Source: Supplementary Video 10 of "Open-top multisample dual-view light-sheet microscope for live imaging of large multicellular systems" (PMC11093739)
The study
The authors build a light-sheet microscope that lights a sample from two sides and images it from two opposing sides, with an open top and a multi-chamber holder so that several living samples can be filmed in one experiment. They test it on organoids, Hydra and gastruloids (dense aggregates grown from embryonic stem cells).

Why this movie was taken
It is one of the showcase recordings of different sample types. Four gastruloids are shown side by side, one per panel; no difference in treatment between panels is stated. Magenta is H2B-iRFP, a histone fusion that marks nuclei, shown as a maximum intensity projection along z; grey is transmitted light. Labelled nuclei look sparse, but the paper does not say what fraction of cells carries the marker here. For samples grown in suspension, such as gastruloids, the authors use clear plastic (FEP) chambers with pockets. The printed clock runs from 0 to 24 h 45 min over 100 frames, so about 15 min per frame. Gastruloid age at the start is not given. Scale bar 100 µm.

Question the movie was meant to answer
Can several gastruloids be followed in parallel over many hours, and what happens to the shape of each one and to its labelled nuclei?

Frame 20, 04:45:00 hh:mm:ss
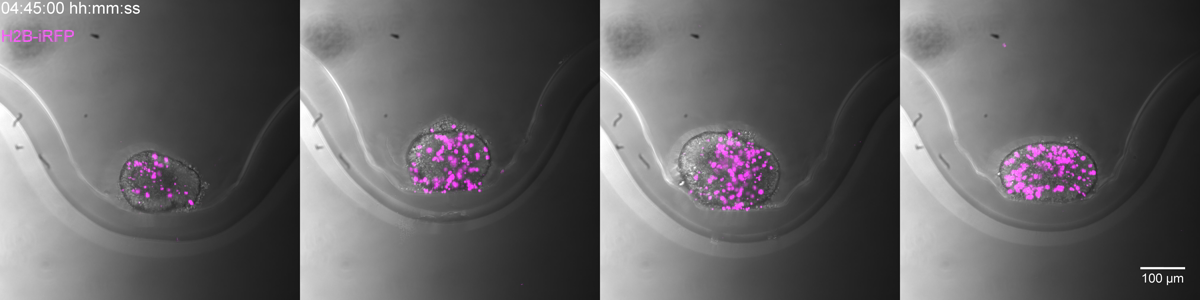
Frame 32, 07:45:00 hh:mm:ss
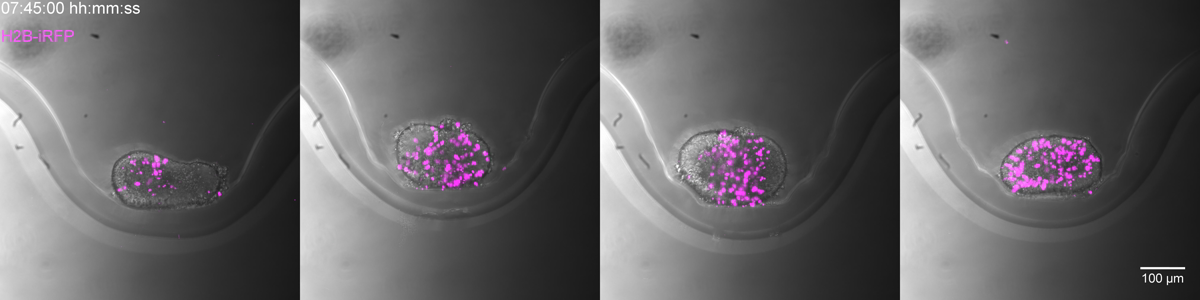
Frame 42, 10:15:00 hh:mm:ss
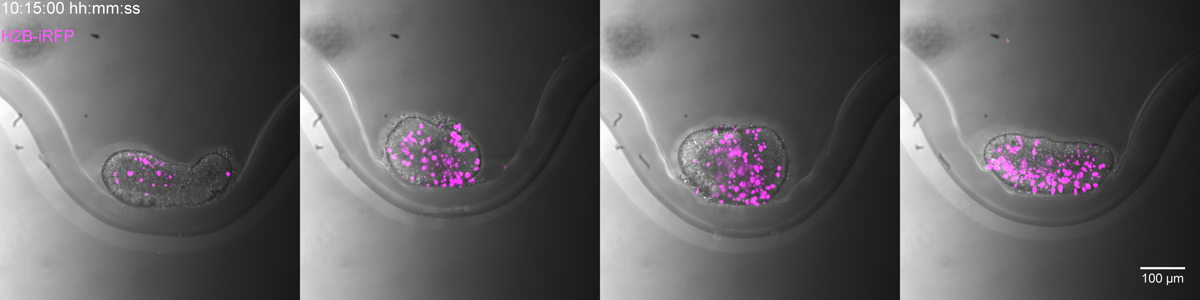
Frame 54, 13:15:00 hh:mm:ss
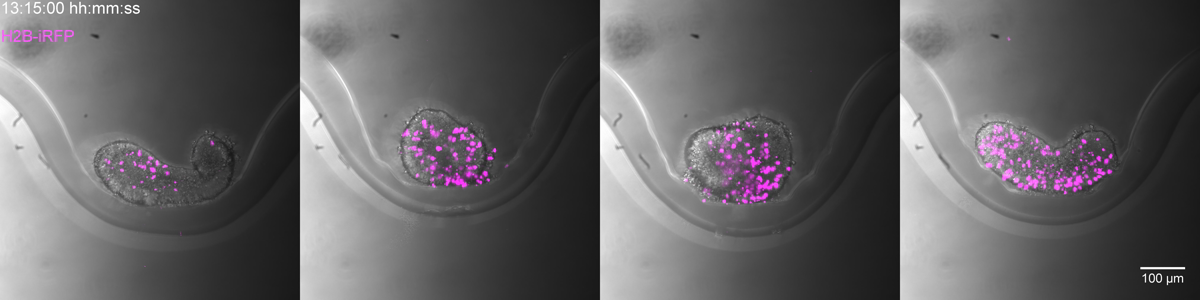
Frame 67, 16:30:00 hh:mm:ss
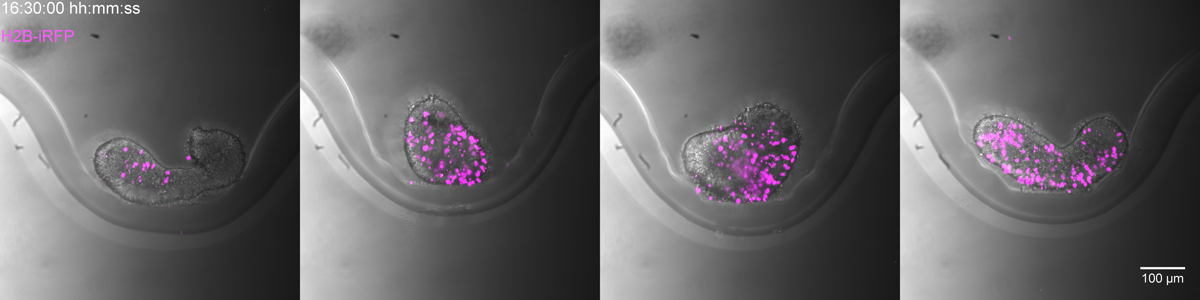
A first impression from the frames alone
New protrusions in three gastruloids are led by label-poor tissue. Seen: the first gastruloid pushes out a nearly unlabelled lobe. The third extends a nearly unlabelled pale lobe. The fourth's arm, which rises after about 18:00, begins with a smooth cap almost free of labelled nuclei, and a few labelled nuclei appear in it only later (clear by 19:00). The label-poor side faces different directions in the first and third, so a fixed instrument shadow is unlikely. Established: gastruloid cells of different fates can differ in adhesion and sort. Inference: reporter-negative cells may be enriched in the extending tissue, either because they sort there, because the reporter is silenced as cells take that fate, or because the unlabelled cells are a different starting population. The notes treat segregation in the first and third separately; the shared link between extension and low label is new. The fourth is the weakest case because its other arm also lengthened while labelled.

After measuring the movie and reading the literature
Two unmarked lobes, but no general protrusion rule
In four mouse stem-cell aggregates, 2 of 6 outgrowths stayed almost free of marked cells, but the other 4 carried marked cells for much or all of the movie, so unmarked tissue does not lead outgrowth as a rule, and the cause of the two unmarked lobes is untested.

A gastruloid breaks symmetry and pushes out one or more poles. The first reader proposed that protrusions in three of four gastruloids are led by label-poor tissue, through sorting, silencing or a different starting population. Counting all outgrowths, 2 of 6 are persistently label-poor.

In the first gastruloid, the body held 19 detected nuclei and the equal-sized lobe 3 at frame 32 (p=0.0005), at every brightness threshold. The lobe tripled while the body barely grew. By frame 90 the nuclear contrast had vanished because the body lost label. In the third, the pale lobe held 5.1% labelled area against 41.0% at frame 78, but that side was already poor at frame 1 (6.8 vs 43.3%), so its label poverty preceded extension.

Elsewhere the rule fails. The fourth gastruloid's right end was as nucleus-rich as its middle at frame 48; its cap was poor at frames 60-66 and filled by frame 74. The arm rose by 13-15 h, earlier than stated. Its left arm and the third's dark lobe carried label. The second's lobe was labelled at first but became relatively depleted (10.5 vs 30.4% at frame 92), which is mixed evidence.

The Supplementary Methods supply a missing fact: 5 or 10% fluorescent cells were mixed with their unmarked parental line. Most tissue is unmarked by design, so a label-poor lobe is most simply uneven contribution by a minority line, notably in the first gastruloid, which had the fewest marked nuclei. That is inference, and my direct test did not support it: at frame 1 the nuclei were not significantly off-centre in any of four panels. The simulation also needs far fewer founder patches than the nominal thirty, and a published 3D study of wild-type mosaics found even mixing. I therefore put it at only 0.45.

A line difference remains open. Nuclei halved in the first gastruloid while rising in the other three, and a p53-mutant line is known to favour posterior fates. Silencing, bleaching and sorting cannot be separated without a second label, fate markers and z-stacks. Optics contribute to the fourth's cap but poorly explain two lobes facing opposite ways.

Extended Data Fig. 6c and Fig. 2 were viewed; neither analyses label position. The paper's one other gastruloid movie shows no protrusions. What is seen is two label-poor lobes in two gastruloids; why, and whether it recurs, is untested.

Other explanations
1. Fate- or line-linked exclusion (marked line less fit or less posterior-competent): about 0.22. For: panel 1's net growth is in the label-poor lobe; its nuclei fall from 24 to 12 while the other 3 panels rise; panel 2's lobe is depleted late. Against: panel 4's two arms and panel 3's dark lobe are labelled. Untested: no fate marker.
2. Reporter silencing in extending tissue (UbC PiggyBac reporter): about 0.12. For: panel 1 loses nuclei; panel 2's lobe and late panels dim. Against: panel 1's lobe is poor when it appears and panel 3's from f1. Bleaching would also dim all panels and cannot be separated.
3. Active sorting of unmarked cells to the tip: about 0.08. For: panel 1's asymmetry develops between f17 and f32; differential adhesion is used in gastruloid models. Against: panel 4's cap and panel 3's dark lobe gain label. No tracking was done.
4. Optics (depth, edge thinness, shadow, threshold): about 0.13. For: edges are low everywhere in panel 4; no z-stacks; panel 3's pale lobe differs in transmitted-light texture. Against: contrast at every threshold; label-poor side is right in panel 1, left in panel 3.
5. Rotation or bending at f18-f19 could change when panel 1's lobe comes into view; it would not remove label from a z-projection.

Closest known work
Nearest: PMC13179131 (opened by keyword): mosaic mouse gastruloids of wild-type H2B-mCherry and H2B-emiRFP670 cells, to 120 h. Same: mixed marked lines with nuclear markers. Differs: cells evenly distributed without clustering in 3D (4-8 gastruloids per condition); p53-mutant cells take more posterior fates. Left as new: only that 2 of 6 outgrowths in this movie are persistently label-poor, without cause.
PMC10866519 (opened by keyword): one 1:16 mosaic gastruloid filmed 91-96 h; convergent extension, differential adhesion in models; no label-poor tip in passages read.
PMC13752376 (opened by keyword): 5% mosaics, similar light sheet; T/Bra-positive protrusions; no label-exclusion result in passages read.
PMC12139830 (opened by keyword): heritable clone fate bias, by sequencing.
PMC5702072 (opened by keyword): T/Bra at the protruding tip.
PMC10241222 (protocol source): not available.

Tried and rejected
Automatic segmentation by texture leaked into the halo and cut off tall lobes; hand outlines used. First script of the asymmetry test failed on a formatting error, rerun in a check. Threshold artefact rejected for panel 1 and 3 lobes and panel 4 cap. Edge thinness measured in panel 4: real, not sufficient alone. Frame 1 off-centre test: not significant in 0 of 4 excluded, i.e. no panel reached p<0.05, which counts against early patchiness. Clone simulation has assumed patch sizes. Searches for segregating chimeric gastruloids returned no label-poor leading tip.

